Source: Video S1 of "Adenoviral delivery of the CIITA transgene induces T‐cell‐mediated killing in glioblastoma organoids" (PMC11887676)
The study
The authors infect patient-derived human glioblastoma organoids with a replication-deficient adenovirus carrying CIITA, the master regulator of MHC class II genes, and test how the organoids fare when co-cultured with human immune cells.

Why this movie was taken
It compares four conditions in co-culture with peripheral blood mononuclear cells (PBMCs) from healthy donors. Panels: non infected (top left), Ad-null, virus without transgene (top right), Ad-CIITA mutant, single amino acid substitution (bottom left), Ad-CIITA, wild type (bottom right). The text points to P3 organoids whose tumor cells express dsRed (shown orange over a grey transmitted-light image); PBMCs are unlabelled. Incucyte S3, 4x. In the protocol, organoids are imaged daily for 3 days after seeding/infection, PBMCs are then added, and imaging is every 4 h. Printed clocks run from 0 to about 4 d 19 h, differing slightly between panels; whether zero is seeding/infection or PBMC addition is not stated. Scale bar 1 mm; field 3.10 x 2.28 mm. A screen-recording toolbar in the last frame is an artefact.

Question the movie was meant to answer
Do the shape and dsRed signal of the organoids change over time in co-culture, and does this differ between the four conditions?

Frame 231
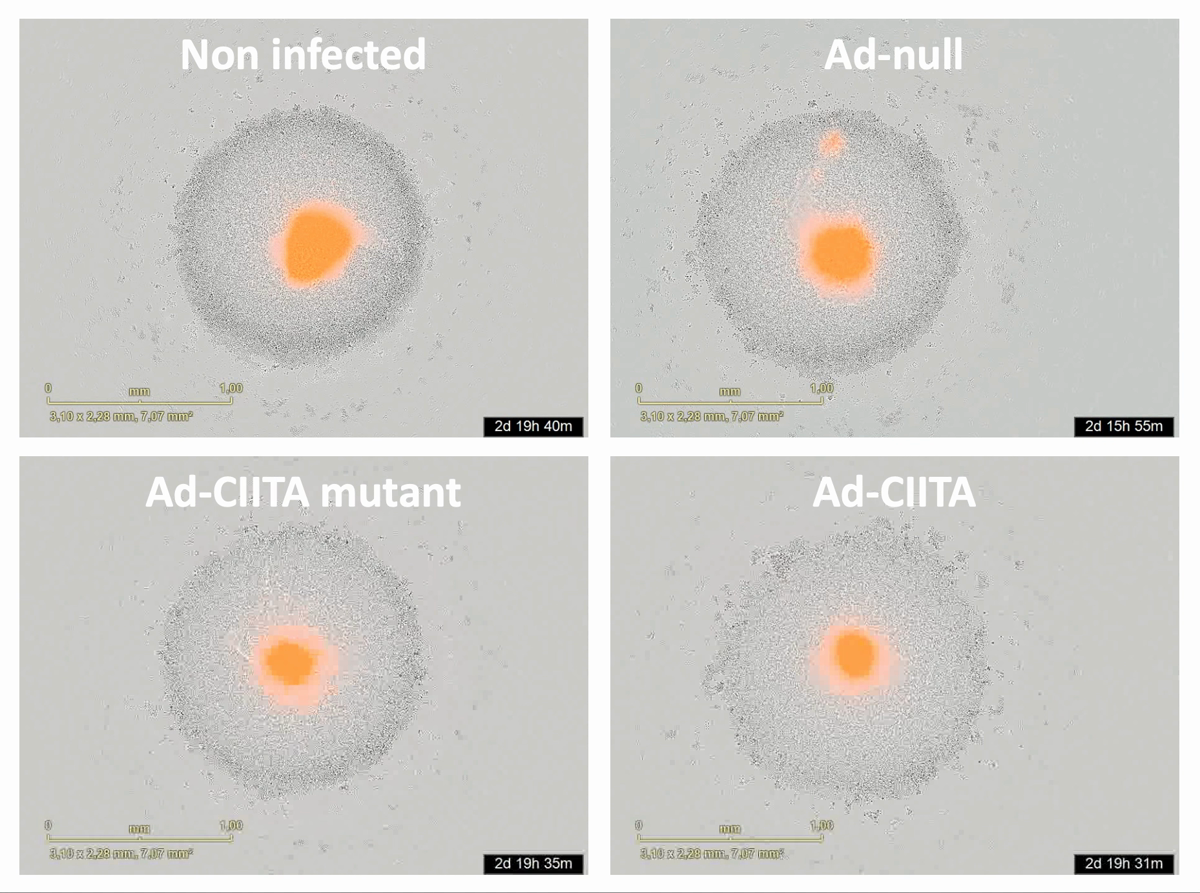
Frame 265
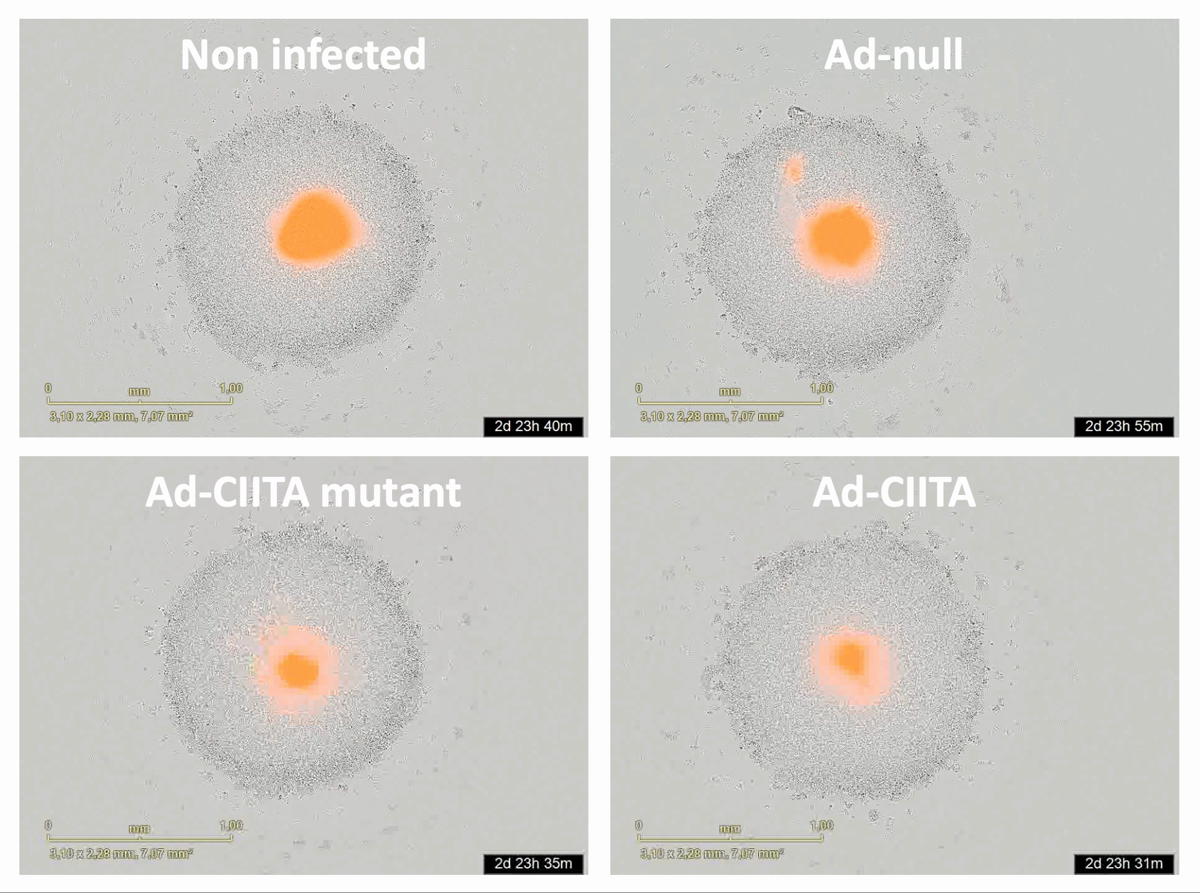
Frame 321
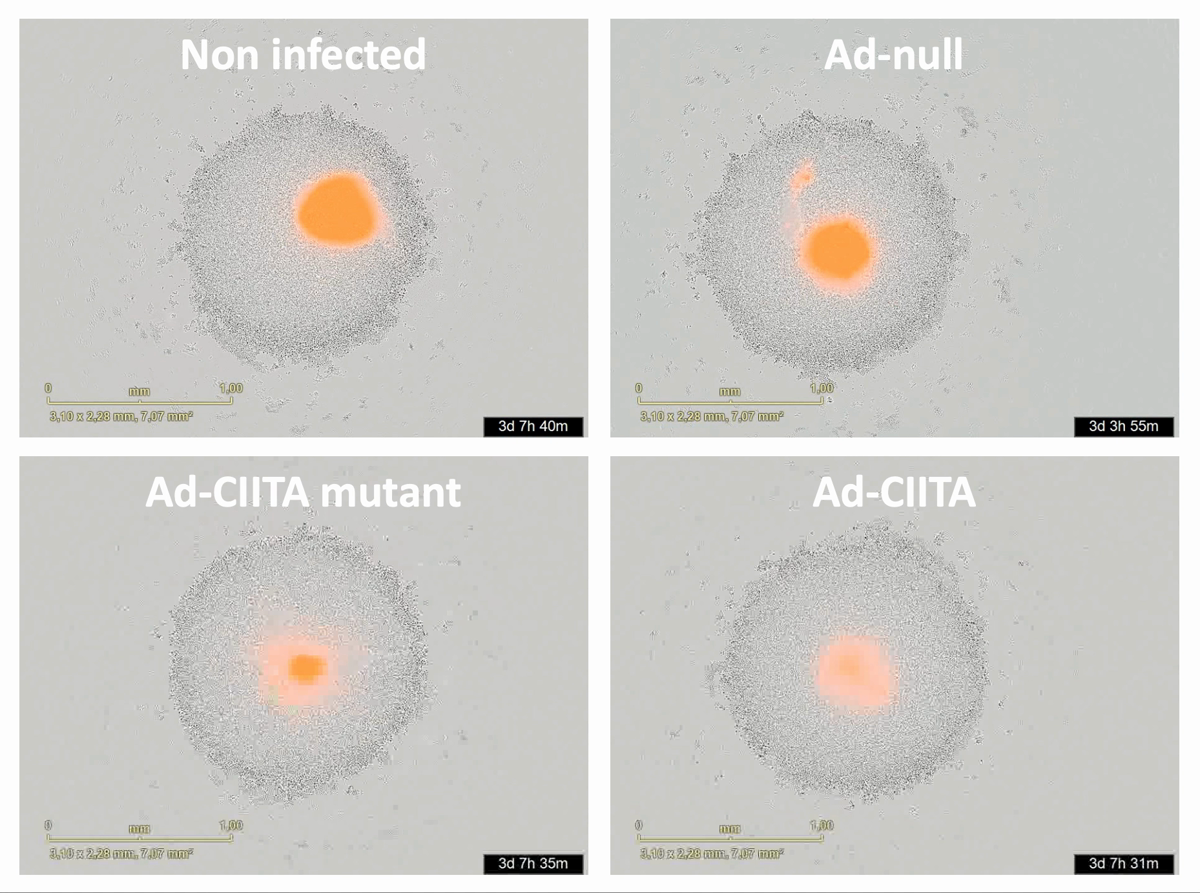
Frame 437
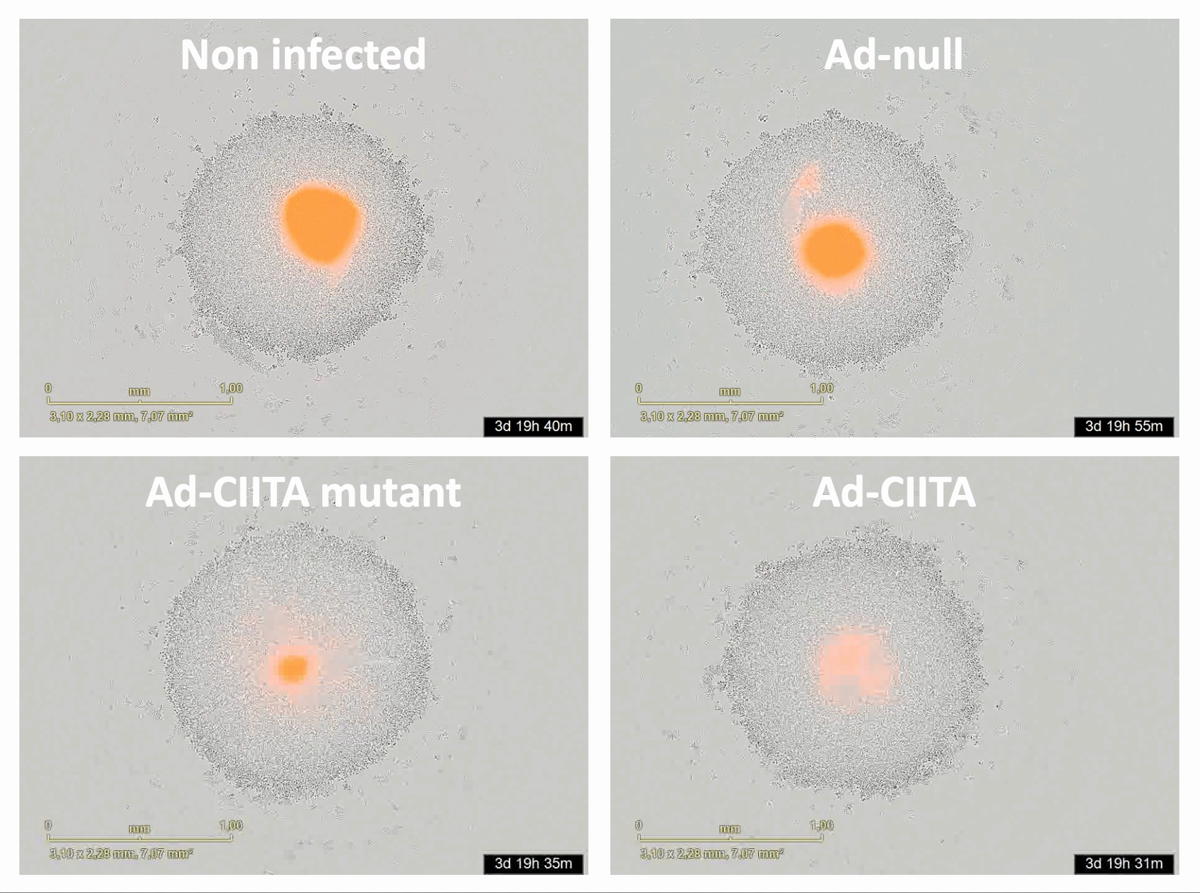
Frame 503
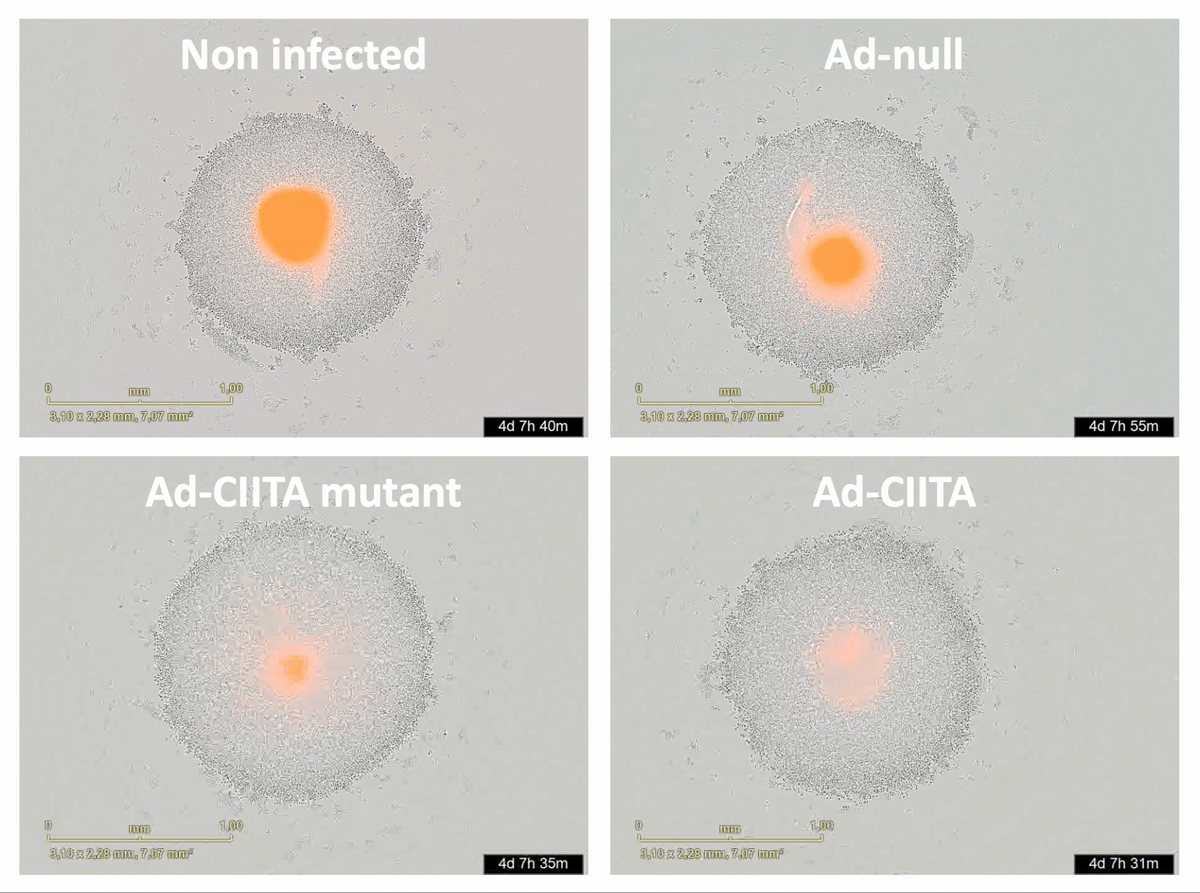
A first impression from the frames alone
The single-residue CIITA mutant tumor also loses its dense core, about a day and a half after wild type. Seen: both CIITA cores begin narrowing by about 12 h of co-culture. The wild-type core is gone by about 24 h, while the mutant keeps a shrinking dense core to about 40 h and a faint point at 56 to 60 h. Non-infected and Ad-null keep dense cores. The background does not predict that a mutant control would collapse at all. Inference: the substitution may leave residual transactivation (a hypomorph), or part of the effect may not need that residue (class I enhancement, direct toxicity of CIITA protein). Starting size does not easily explain CIITA versus control, because the Ad-null core began about as small as the Ad-CIITA core and survived. It could explain part of the mutant's delay, because the mutant organoid began larger than wild type. One organoid per condition.

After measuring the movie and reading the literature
Mutant CIITA tumor also collapses, with slow tail
In this movie one brain-tumor organoid carrying a CIITA protein that cannot switch on MHC class II genes still shrank once immune cells were added, as did one with normal CIITA, but it kept a small core about a day longer; the paper already reports that both versions trigger killing.

What cannot be tested here comes first. The movie has one organoid per condition, no wells without PBMCs and a saturated display, and the paper has no second movie. Any cause for the timing is therefore inference.

CIITA switches on MHC class II genes, so a mutant that cannot do this might be expected to behave like empty virus. It does not. After PBMCs arrive, dense cores are lost in 2 of 2 CIITA organoids (wild type and mutant) and 0 of 2 controls. The wild-type core falls from 294 um to 6 um between 4 and 24 h. The mutant falls from 344 to 182 um by 24 h, is still 124 um at 48 h and leaves the dense class at 60 h.

The reader's lag is real but a little long: 25-33 h in all six brightness thresholds where both cores shrink below 60 um, with the same order in the other four. Starting size does not explain it, since going from 200 to 60 um takes wild type 6-8 h and the mutant 30-34 h. Nor is it a plain shift, because the mutant starts no later. Whether it starts earlier is not established: the lead seen relative to the 4 h image nearly vanishes against the pre-PBMC image. At low thresholds the mutant has even lost more tissue than wild type up to 32-36 h, so the tail concerns the bright core only.

The reader offered a hypomorph, class I enhancement, direct toxicity, or an effect that does not need the residue. The paper answers most of this. The mutant is excluded from the nucleus and gives no class II. MHC-I is reported as largely unaltered. Organoids without PBMCs, or behind a transwell, do not break down. Contact-dependent, largely class II-independent immune killing is the authors' own headline and this video's legend. It is not uniform: 1 of 3 mutant replicates at 1:10 ended near 0.9 of its start.

The slow tail is also in print though undiscussed: Fig. 4B means cross and the mutant ends higher, and the graphical abstract shows a faint residual spot. Ordinary variation leads as its cause; lower mutant expression and a missing CD4/class II arm remain possible.

The nearest result outside the source is cytoplasmic CIITA mutants that retain a role in HIV Gag processing. I found no other report of immune killing by class II-dead CIITA. The observation is confirmed; its main content already belongs to the source paper.

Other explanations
1. Hypomorph with residual class II transactivation. Against: HLA-DRA at baseline in 2 of 2 lines; no surface class II at 72 h or day 6; no HLA-DRa staining. Traces or other target genes not excluded. 0.05.
2. Class I enhancement. Against: text states MHC-I largely unaltered (Fig. S3A not available). 0.05.
3. Direct toxicity of CIITA protein. For: end-point growth without PBMCs is about 1.0 in both CIITA arms vs 1.2 Ad-null and 1.5 non-infected (by eye); CIITA slows glioma growth without immunity in PMC11593141. Against: no collapse without PBMCs or across a transwell. Possible contributor 0.1, not the cause.
4. Virus itself. Against: Ad-null keeps its core (1 of 1); Ad-GFP does not kill (Fig. 5D). But Ad-null also fades late in Fig. 4B. 0.03.
5. Larger starting size explains the delay. Against: size-matched comparison in 6 of 6 measurable thresholds. 0.05 as main cause.
6. Lower mutant CIITA expression explains the tail. For: mutant mRNA about a tenth of wild type in P3NS, a quarter in T16NS (by eye), weaker P3NS protein. Against: cell lines, not these organoids; T16NS protein goes the other way; onset here is not later. 0.25.
7. Well-to-well or transduction variation, e.g. a less infected centre. 0.5 for the tail; untested.
8. Display saturation or a compact dead dsRed clump. Order of core loss holds in 10 of 10 thresholds, but clipping hides core brightness and viability of the residue is unknown.

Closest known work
Nearest: PMC11887676 (source, opened): same experiment, same main finding. Left as new: only the residual bright-core timing in one organoid, itself consistent with its Fig. 4B.
PMC2892040 (passages opened): cytoplasmic CIITA mutants GTP2, GTP3, L1035P fail to activate HLA-DRA yet keep a function (HIV Gag processing). Same principle; no tumor or T-cell killing.
PMC7866136 (review, passages opened): many CIITA mutations alter localisation; no killing in the passages read.
PMC11593141 (passages opened): non-immune growth inhibition of glioma cells by CIITA; growth, not PBMC-dependent collapse.
PMC10778432 (passages opened): CIITA-expressing human glioma cells did not activate tumor-infiltrating immune cells; different effectors, opposite outcome.
PMC10040613 (search entry only): vaccination with class II-positive GL261-CIITA.

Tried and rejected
My first-draft claim that the mutant is clearly ahead early: narrowed, because it nearly vanishes when normalised to the pre-PBMC image. My first-draft 28-36 h delay came from 4 h steps; interpolation gives 25-33 h. Integrated display red: rejected because the core is clipped and a halo appears in all four panels with PBMCs. Starting size as the cause of the delay: rejected. Splice or clock artefact: printed clocks are held about 30 frames, and mutant frames 601 and 701 carry the same clock, so small within-hold changes are not new time points. Uniform time shift: rejected, onset is not later while the tail is. Literature searches for killing by class II-dead CIITA found only the source; one on spheroid residual-core kinetics found no direct match in titles and openings.

